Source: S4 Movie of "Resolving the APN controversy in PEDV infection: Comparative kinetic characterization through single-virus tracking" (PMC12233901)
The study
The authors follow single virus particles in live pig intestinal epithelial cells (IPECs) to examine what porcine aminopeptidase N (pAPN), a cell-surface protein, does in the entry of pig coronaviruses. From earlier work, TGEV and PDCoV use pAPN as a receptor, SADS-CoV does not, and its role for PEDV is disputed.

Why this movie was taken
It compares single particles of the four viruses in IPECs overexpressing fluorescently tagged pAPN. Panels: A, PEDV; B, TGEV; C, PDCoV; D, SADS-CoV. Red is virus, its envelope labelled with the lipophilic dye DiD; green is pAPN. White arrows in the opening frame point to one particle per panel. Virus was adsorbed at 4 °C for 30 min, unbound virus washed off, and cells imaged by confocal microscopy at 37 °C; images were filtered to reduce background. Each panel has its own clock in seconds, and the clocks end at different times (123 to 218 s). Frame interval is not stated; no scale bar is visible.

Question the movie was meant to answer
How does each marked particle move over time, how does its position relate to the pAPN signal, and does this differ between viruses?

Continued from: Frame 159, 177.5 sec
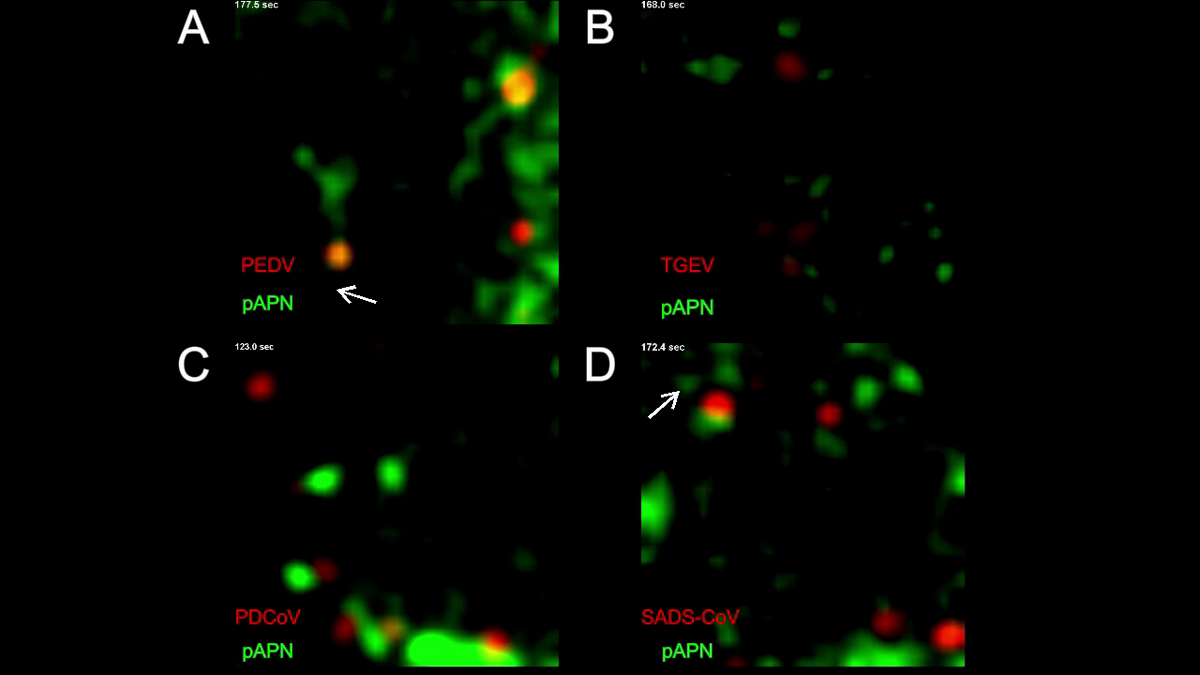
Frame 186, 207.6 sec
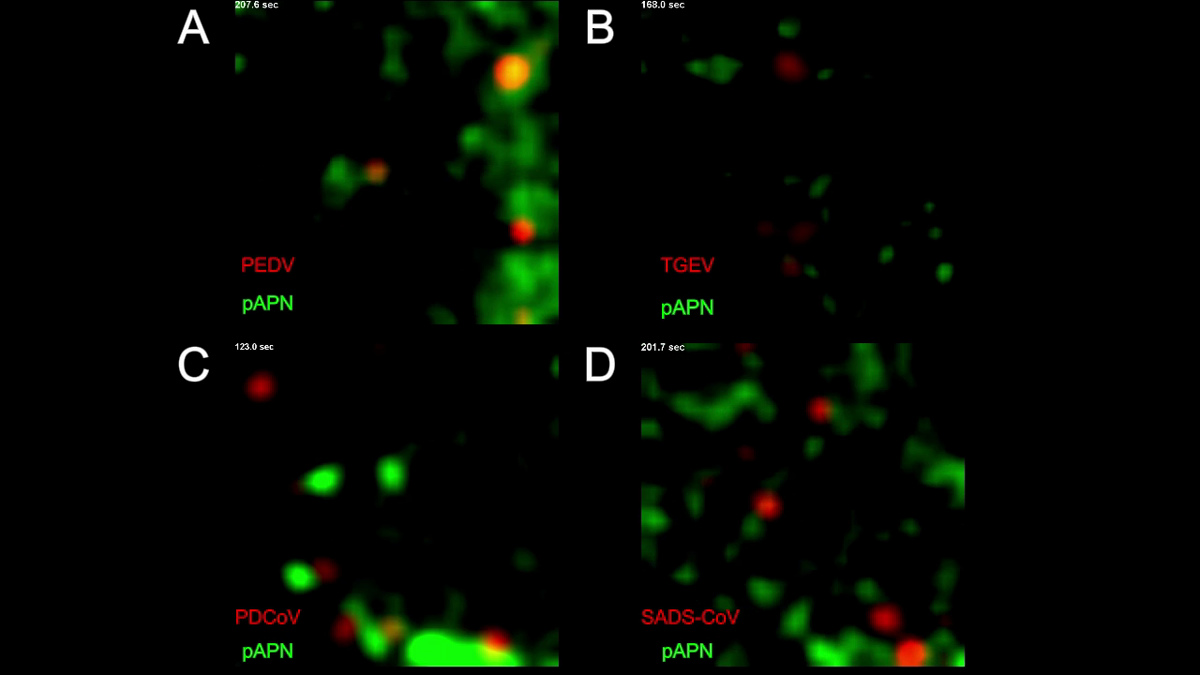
SADS-CoV only partly passes the remaining test. The marked particle keeps changing pAPN overlap for about 20 s while it moves, longer than "passing contact" implied, but the signal shifts between flanks, nearly vanishes at 188.7 s and is gone by 195.2 s on its own clock. The particle then travels farther, with only weak overlap and edge contact at 201.7 s. A temporarily shared membrane compartment could explain this without receptor binding. A bright SADS-CoV particle beside the pAPN-rich region also coincides strongly with pAPN at one time point, then loses it.

PEDV's marked particle creeps toward the pAPN patch, its overlap peaking on the way, then travels faster past it toward the pAPN-rich region. On reaching the patch at 204.3 s its DiD abruptly almost disappears, then partly returns at 207.6 s as the virus emerges on the far side, still touching the patch. The recovery favours a brief move out of focus over dye loss by fusion. The patch stays behind, so it was not the carrier, and weak pAPN remains within the outline. The bright PEDV particle now makes small confined movements, retaining pAPN: longer association than SADS-CoV, but not proof of binding.

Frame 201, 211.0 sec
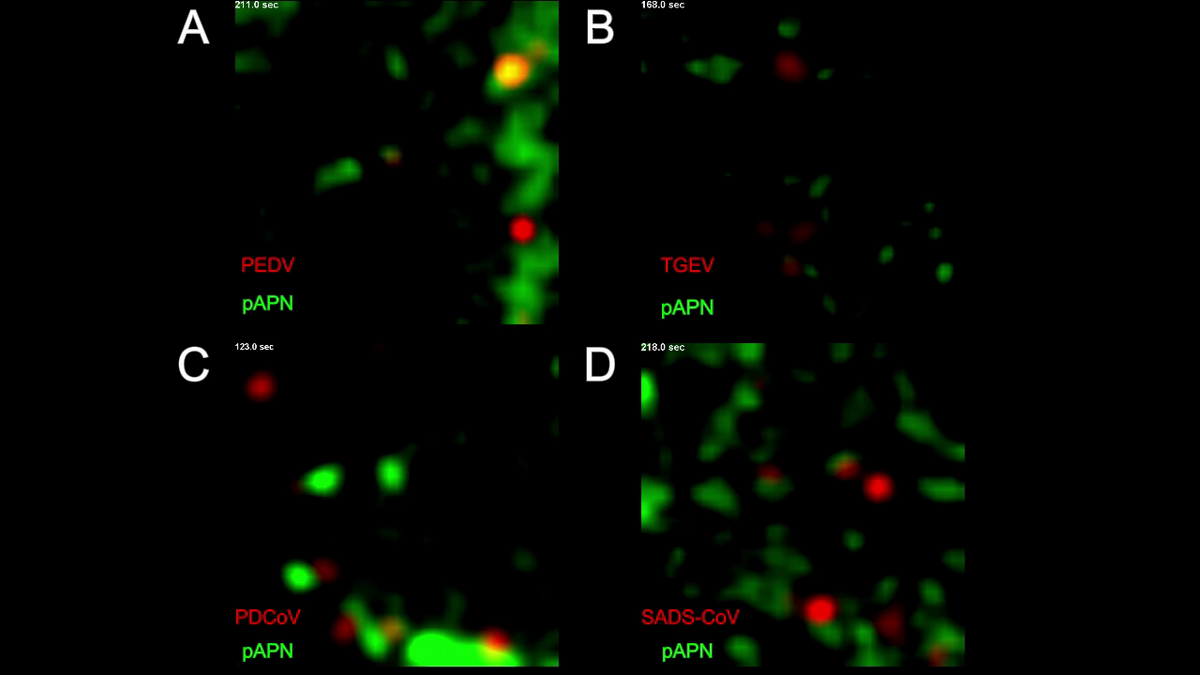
SADS-CoV ends the movie in transport without a lasting pAPN partner. The marked particle, which can be followed step by step with no other bright particle near its path, travels mainly in one direction toward the pAPN-rich region, slowly at first, then in a long step at 211.4 s and shorter ones after. pAPN overlaps it partly during that step but is gone by 214.7 s, leaving only edge contact at 218.0 s. Another appears to move the opposite way, so stage drift is not the cause; a third dims while gaining pAPN. Vesicle or surface transport through pAPN-bearing membrane would explain this.

PEDV's marked particle detaches from its patch in one step, confirming that the patch was not its carrier. It keeps some pAPN on one side as DiD fades further, probably through defocus. The bright PEDV particle retains strong overlap. Its stationary neighbour is almost pAPN-free at this moment, but it has swung between none and partial overlap throughout, as expected from chance beside dense pAPN. PEDV therefore shows longer association than SADS-CoV in some particles, without proving binding. PEDV's clock stops at 211.0 s; TGEV and PDCoV remain frozen.

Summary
Coronaviruses attach to enterocytes through their spike proteins, and membrane traffic at 37 °C then carries bound particles along or into the cell. Aminopeptidase N (pAPN) rides the same moving membranes, so prolonged co-movement is more informative than overlap.

TGEV's marked particle wandered locally with fluctuating but persistent pAPN from the start, through remodelling of the surrounding pAPN, and still carried some at 155.4 s; it then travelled away pAPN-free before its clock stopped at 168.0 s. PDCoV moved back and forth with one offset pAPN spot, drifted with it until 113.0 s, parted from it at 116.4 s and left it behind in two large steps, meeting other pAPN by 123.0 s. PEDV made a short early excursion, nearly lost its pAPN at 30.1 s, then hovered for over two minutes with flickering pAPN before travelling with some of it until 211.0 s. SADS-CoV crept slowly while exchanging brief contacts, with one changing overlap lasting about 20 s before 195.2 s, and travelled without a lasting partner to 218.0 s. Internalisation and fusion were never directly visible.

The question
The movie answers this partly. pAPN covered at least about a third of the marked TGEV particle in 97% of time points to 155.4 s, and of marked PEDV in 94%, against less than 10% of nearby positions. PDCoV's spot was more offset but stayed within about one particle diameter until 113.0 s. Marked SADS-CoV had such overlap in only 21% of time points, little above the 15% of its surroundings, so its contacts are mostly what chance would give. Marked PEDV thus resembled the receptor users more than SADS-CoV, both at rest and while moving. The contrast is not absolute: a stationary PEDV particle beside dense pAPN overlapped it no more than its surroundings did. Association also need not mean dependence: APN-null piglets resist TGEV but not PEDV (PMC6742759). One marked particle per virus, pAPN overexpression and limited resolution leave PEDV binding, and pAPN's necessity for entry, unproven.

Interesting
1. TGEV and PDCoV lost their pAPN partners late. Virus may be sorted away from its receptor after uptake, or simply dissociate at the surface. I am fairly confident of the separation but not its cause. Markers for early and late endosomes, an acid-wash or surface-quenching assay, and a fusion reporter would distinguish these. DiD alone would not: in work on HIV, DiD spots vanish after fusion at the surface but persist after fusion in endosomes (PMC10510587).

2. PDCoV's pAPN spot swung around the virus while staying attached, then stretched as they parted. This suggests a flexible membrane link or rotating carrier. Confidence is moderate, because sequential channel capture could distort offsets. Simultaneous two-colour, faster 3D imaging with multicolour bead controls, with and without actin or microtubule inhibitors, would test it.

3. One PEDV particle sat beside dense pAPN all movie yet overlapped it only intermittently, while the marked particle kept pAPN outside that region. Local pAPN abundance may therefore not set association; another attachment factor or a different depth could explain it. Confidence is low to moderate. 3D tracking in pAPN-knockout cells rescued with wild-type or binding-deficient pAPN would help.

